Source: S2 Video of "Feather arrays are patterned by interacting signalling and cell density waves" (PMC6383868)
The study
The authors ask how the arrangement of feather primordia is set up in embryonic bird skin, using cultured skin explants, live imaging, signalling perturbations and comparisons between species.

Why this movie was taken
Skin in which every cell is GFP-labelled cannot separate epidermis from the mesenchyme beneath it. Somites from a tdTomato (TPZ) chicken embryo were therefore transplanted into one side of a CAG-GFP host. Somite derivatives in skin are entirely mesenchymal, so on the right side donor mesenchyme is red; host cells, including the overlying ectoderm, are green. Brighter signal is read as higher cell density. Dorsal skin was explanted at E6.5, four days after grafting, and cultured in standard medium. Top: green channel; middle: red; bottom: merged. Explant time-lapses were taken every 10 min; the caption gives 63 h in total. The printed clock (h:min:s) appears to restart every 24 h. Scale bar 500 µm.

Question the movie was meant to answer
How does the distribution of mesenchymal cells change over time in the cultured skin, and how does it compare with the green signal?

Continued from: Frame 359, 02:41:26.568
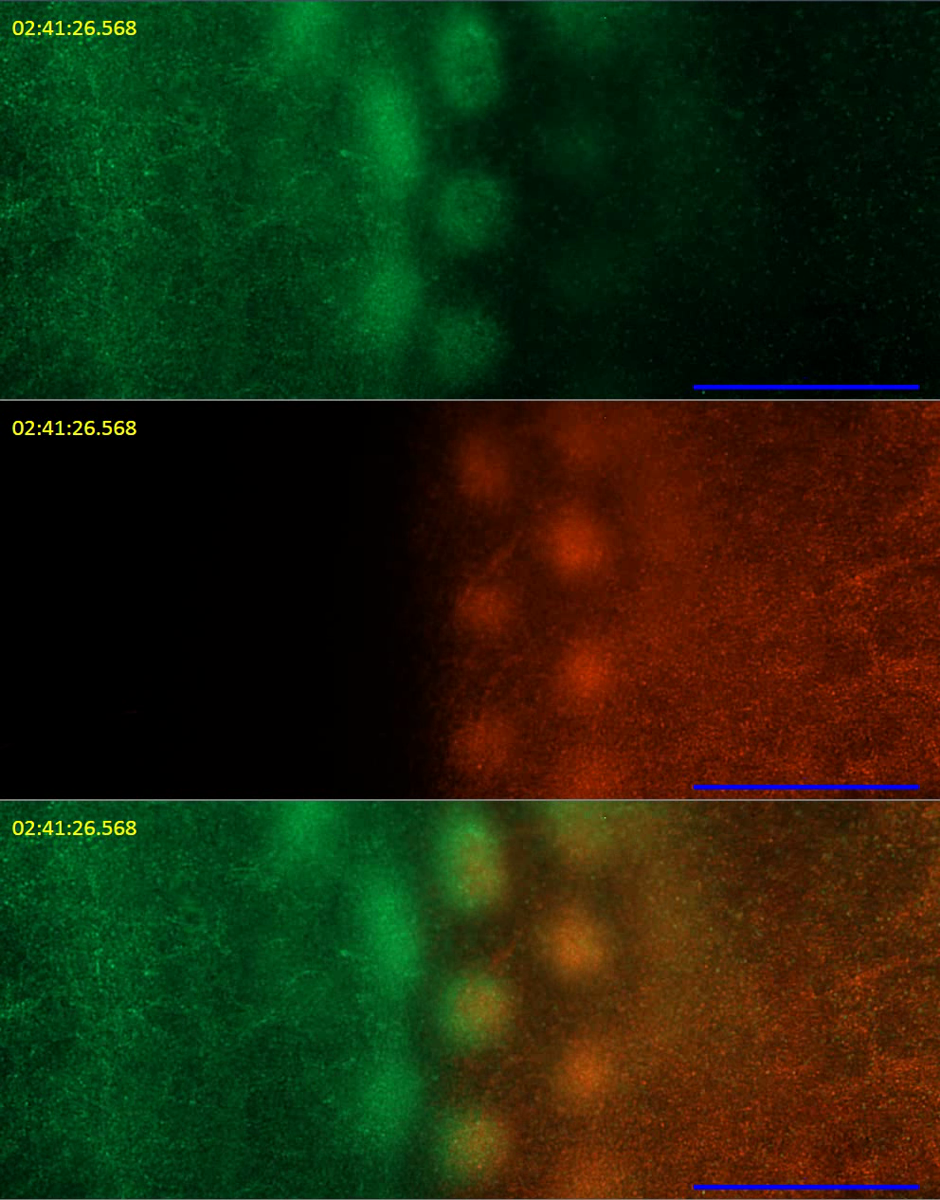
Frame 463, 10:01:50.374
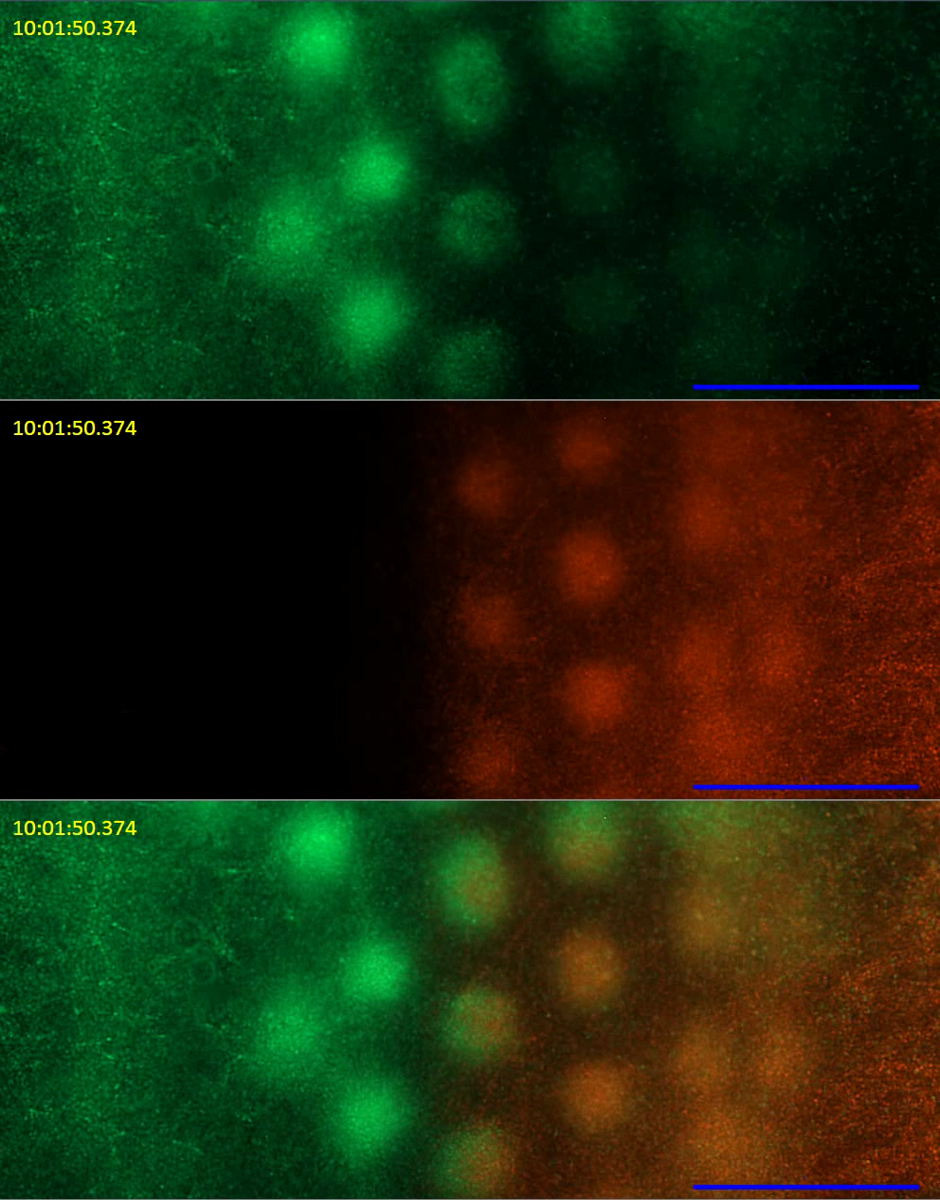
The skin keeps extending its pattern laterally, and aggregation is still sharpening the newer rows. The two elongated host patches have shortened into round condensations, mostly by 06:31. The suspected third host row is now real: one spot becomes compact and bright, and a second grows in from about 06:31, level with the gap between the row-two primordia.

Donor mesenchyme repeats band-then-spots: a diffuse tdTomato band thickens roughly 0.25 mm lateral to the second row by about 05:01, then breaks into patches between 07:41 and 10:01. Another patch lies further out, almost level with its neighbour and only about 0.17 mm from it, so the offset is not yet tidy there. Repetition on both sides strengthens the idea of spreading competence plus local aggregation.

In the border primordia, tdTomato stays centred about 40–50 µm toward the donor side of the GFP, but GFP extends across much of each spot. Host and donor mesenchyme may therefore have mixed only partly, although host epidermis over donor cells would give the same overlap. GFP over the second donor row does not scale with tdTomato: one spot has the most GFP but weaker tdTomato. Bleed-through alone therefore cannot explain it; placodes or some host mesenchyme could.

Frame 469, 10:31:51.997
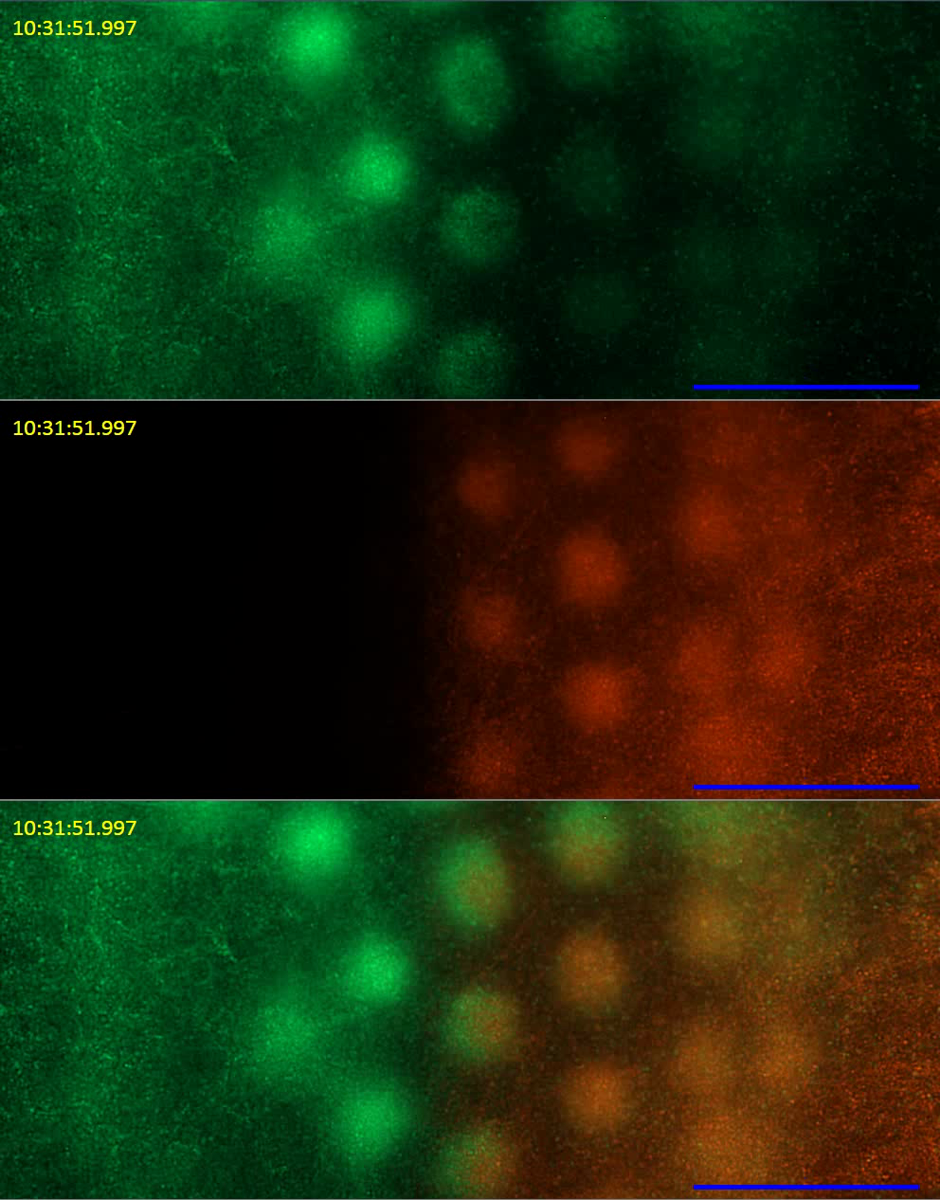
The skin is holding its established pattern while the newest primordia mature slowly. No primordium appears, merges or disappears over this half hour, and the three host rows and two inner donor rows keep their positions, so their spacing is now stable. GFP dims across host skin at 10:21 and largely recovers by 10:31 while tdTomato stays nearly steady, which fits illumination or detection rather than host cells dispersing. The later third-row host spot remains softer than its neighbours, probably because its cells are still gathering.

In the outer donor mesenchyme, one patch stands out slightly better as tdTomato beside it thins. This would suit continued local gathering, though the change is near the flicker level. The border primordia still combine GFP across much of each spot with tdTomato offset toward the donor side, so this half hour adds nothing on how far their cells mix.

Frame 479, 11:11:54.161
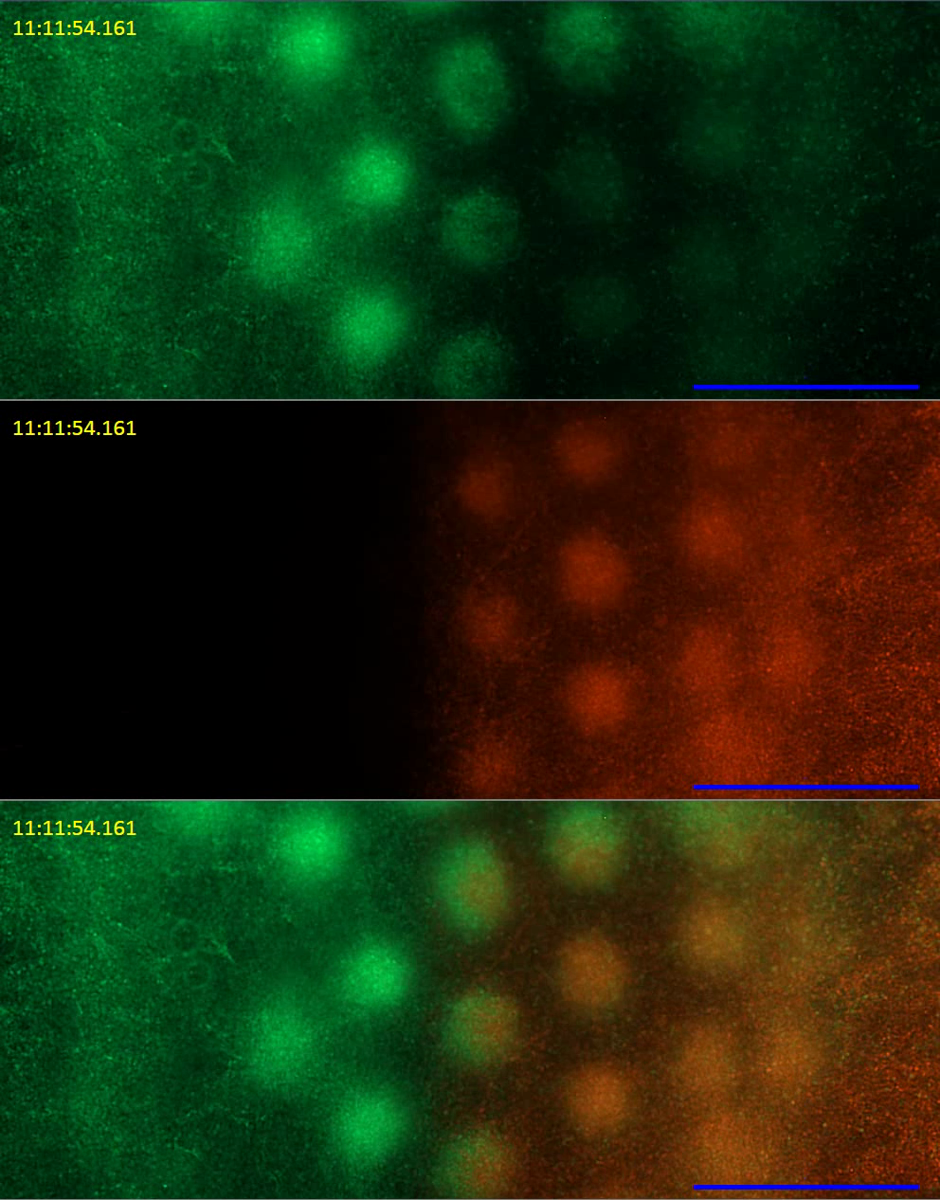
The youngest host primordium is still condensing, while the older pattern simply holds. In the third host row, the softer spot draws into a more compact condensation, and the diffuse GFP bridge joining it to the neighbouring second-row primordium fades gradually, leaving a clearer gap by 11:11. This supports my earlier guess that its cells were still gathering. Cells in the bridge probably join one aggregate or the other, as short-range attraction would produce, although single cells cannot be followed and a small focus change could sharpen the spot too. Its centre also sits slightly further lateral, while neighbouring host spots shift a little along the row together, so part of the movement is probably tissue drift.

No primordium is added or lost. Donor condensations keep their spacing, and the outer tdTomato patches remain joined by diffuse mesenchyme. The patch that I thought was standing out better has not sharpened further, so that hint of progress remains unconfirmed.

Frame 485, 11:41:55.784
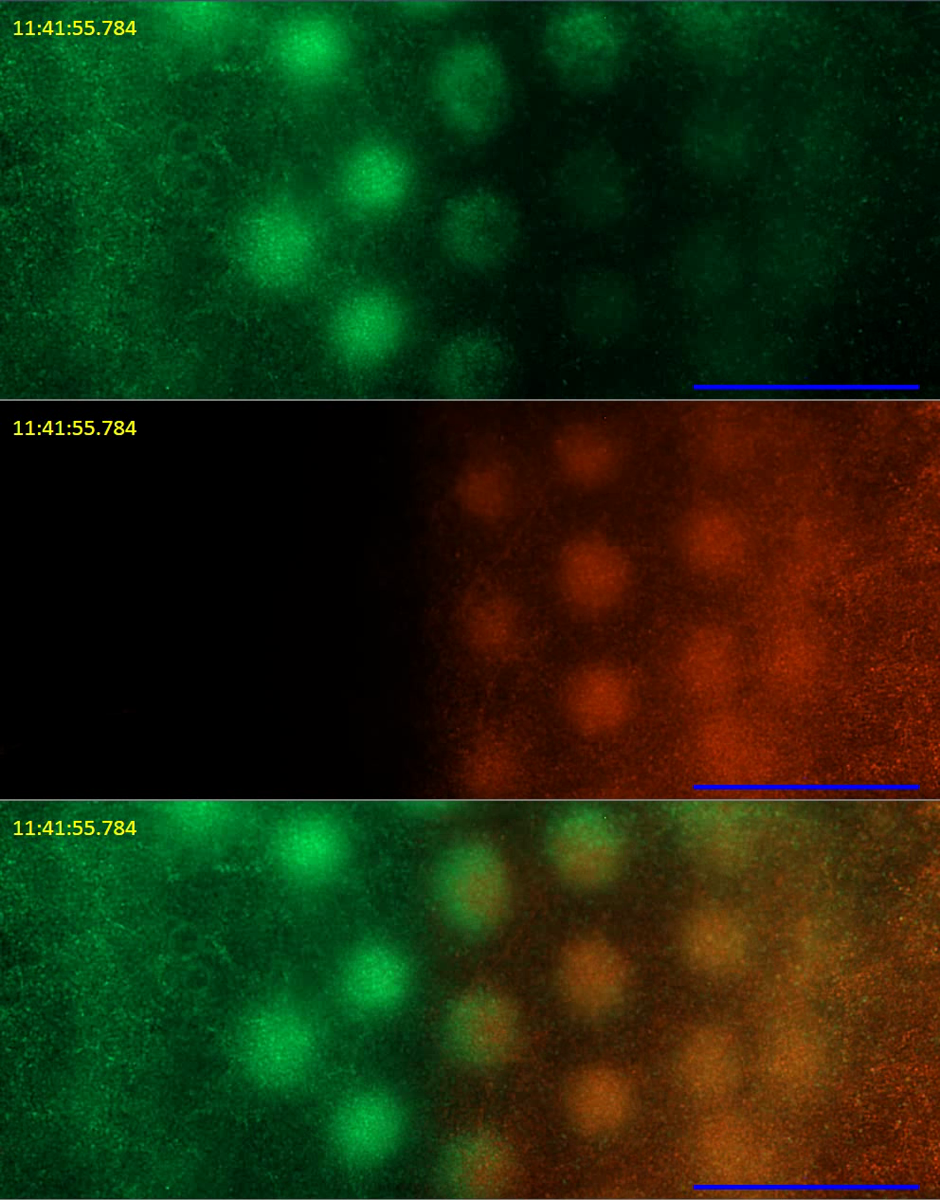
The youngest complete host primordium is finishing its condensation: the soft third-row spot is now round, compact and nearly as bright as its second-row neighbours. Its gain probably reflects rising cell density, because those neighbours brighten little, if at all, overall, and the GFP dip around 11:31 affects host skin generally before recovering. The last of the diffuse bridge toward row two has thinned, as expected if intervening cells join an aggregate, though growth in place or a local focus change could add to the brightening.

The spot's centre moves only about another 5 µm laterally this half hour, but nearly 20 µm since 10:31, while the second-row primordia shift laterally by a few micrometres at most. Drift along the rows does not explain that lateral part, so uneven recruitment or reshaping is more likely.

Donor mesenchyme keeps the same condensations. One patch in its third row looks slightly rounder, but the outermost patch remains blended with surrounding mesenchyme. Host skin lateral to the third row is mostly still a broad, unsegmented GFP band, yet one patch at the edge of view, about 0.24 mm lateral to the nearest third-row primordium, is brightening. This is probably the first sign of a fourth row, starting at one end of the row.

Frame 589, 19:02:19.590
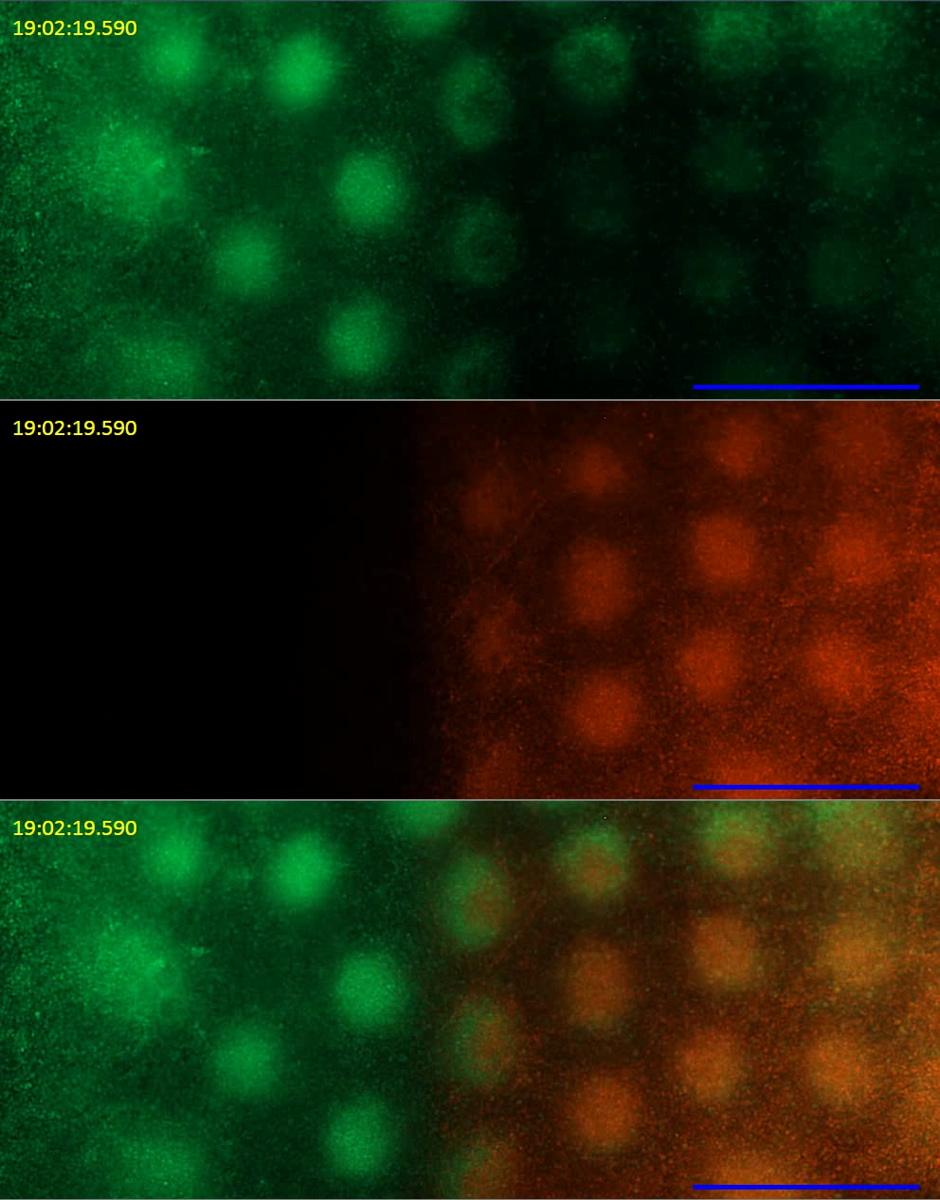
The skin is adding a fourth row on both sides at about the same time. On the host side the patch at the edge of view leads and becomes a distinct primordium. Along the rest of the lateral band, broad patches then break out from about 14:20 to 15:40. The clearer one lies between the two third-row primordia and is still diffuse, so its cells are probably still gathering. In the donor sheet, fourth-row tdTomato condensations separate between about 15:12 and 17:52; one of them is the outermost patch already present at 10:01. They lie almost level with the third row, so band-then-spots repeats without strict alternation.

Spacing also adjusts: that outermost patch shifts roughly 100 µm laterally, widening its gap from the third row from about 0.2 to 0.29 mm, and the host third-row spot shifts about 75 µm, while neighbouring primordia move about 20 µm or less. Uneven recruitment or local stretching could explain this.

In the border primordia and one second-row donor primordium, GFP resolves into a rim around a dimmer centre, which in the donor example is filled by tdTomato cells; the border rims are incomplete and weaker on the donor side. This would suit host epidermis wrapping a mesenchymal core as buds start to dome, though peripheral host mesenchyme or focus could contribute. Bleed-through would not put GFP at the rim.

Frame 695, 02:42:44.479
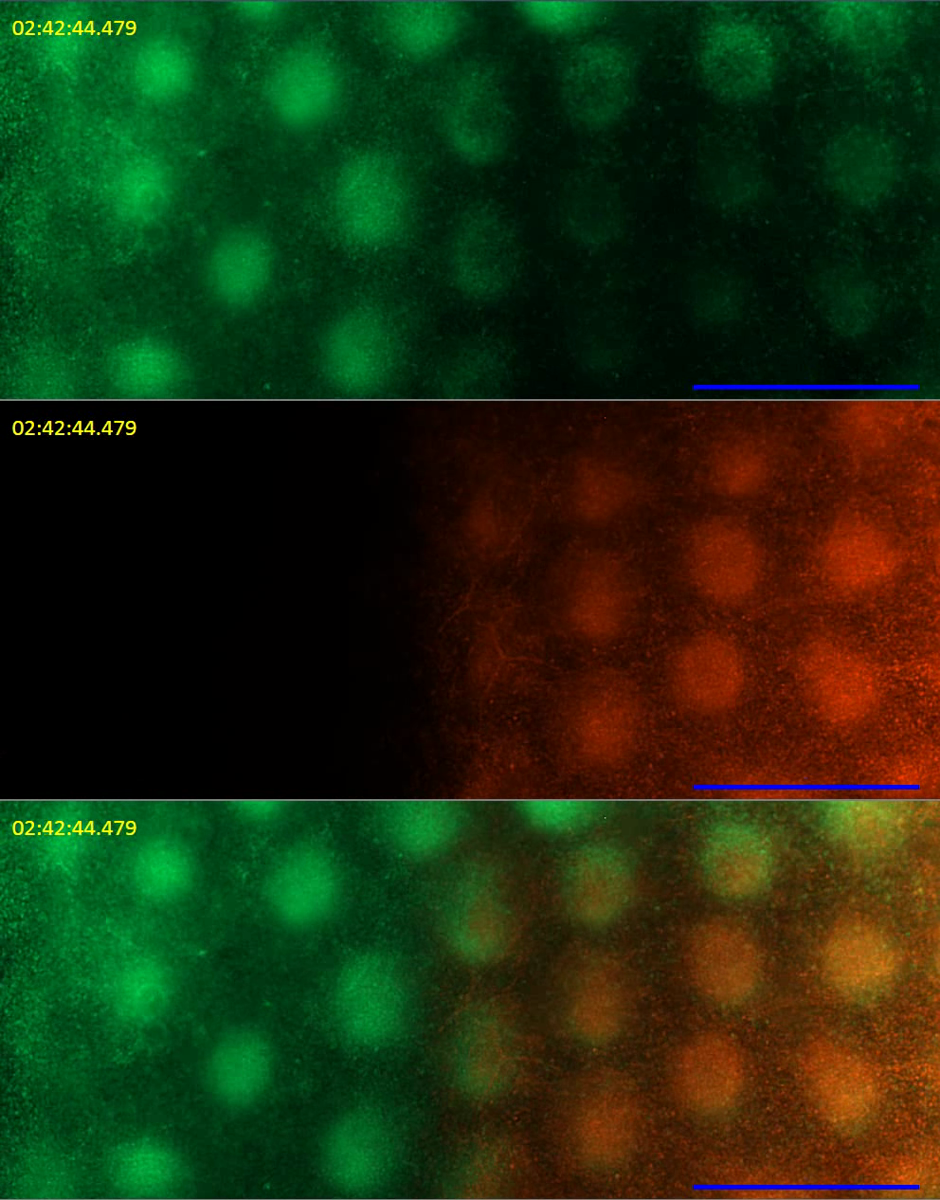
The skin is completing its fourth row and starting a fifth, while inner primordia mature. The clearer host fourth-row patch narrows gradually, from about 175 µm across at half height at 19:02 to 135 µm by 22:42 and 120 µm by 00:12, supporting inward gathering of mesenchyme. Donor fourth-row condensations brighten rather than narrow over the same hours, so host compaction looks quicker, though the reporters differ. Further out on the host side, another patch emerges at the edge of view from about 00:12 and is clearly brighter than the skin around it by 02:42, probably the first of a fifth row.

In the border row, tdTomato condensations dim. In the second donor row the cores mostly hold their brightness, but tdTomato around them rises, so they stand out less, and the middle core narrows. Doming buds shifting relative to the focal plane could explain this better than dispersal, since spacing holds. The third-row donor primordium nearest the edge of view now also has a GFP rim around a tdTomato core.

My epidermal-wrapping reading of such rims needs caution: drift along the rows has brought in a nearby strongly GFP-positive primordium with little tdTomato, so the graft probably ends there and host mesenchyme could supply the rim.

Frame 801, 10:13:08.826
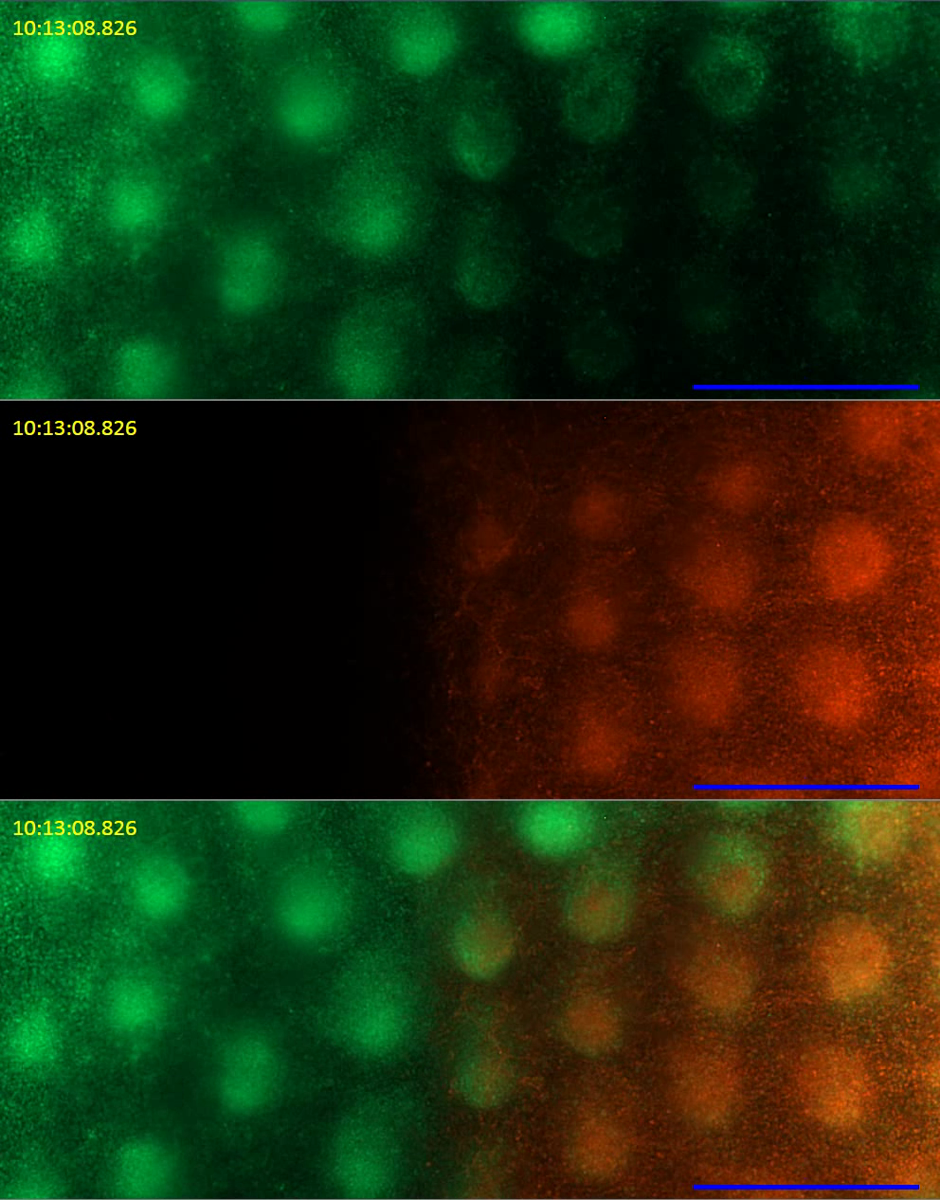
The skin is filling in a fifth host row while older rows become feather buds. The patch already present at the edge of view at 02:42 brightens, stays broad until about 06:22 and is compact by 08:53–10:13. A second, further along the row, is distinct by about 05:02, and a fainter third appears beyond it. As before, mesenchyme probably gathers first, then tightens, although drift also carries tissue along the rows.

Second-row host primordia gain a wide, soft halo with GFP strongest toward the same end of the row, as do several neighbours. This would suit buds rising and tilting in a shared direction, though lighting or focus could contribute. In the donor sheet, second-row tdTomato cores tighten, mostly to 100–120 µm across, while the third row loses contrast against a brighter surround and its cores begin to narrow, the change the second row showed earlier, so maturation probably sweeps outward.

Faint GFP rims now surround second-row tdTomato cores well inside the graft, away from its GFP-rich end. This restores support for epidermal wrapping, which I had made too dependent on the graft's end, but scattered host mesenchyme is not excluded.

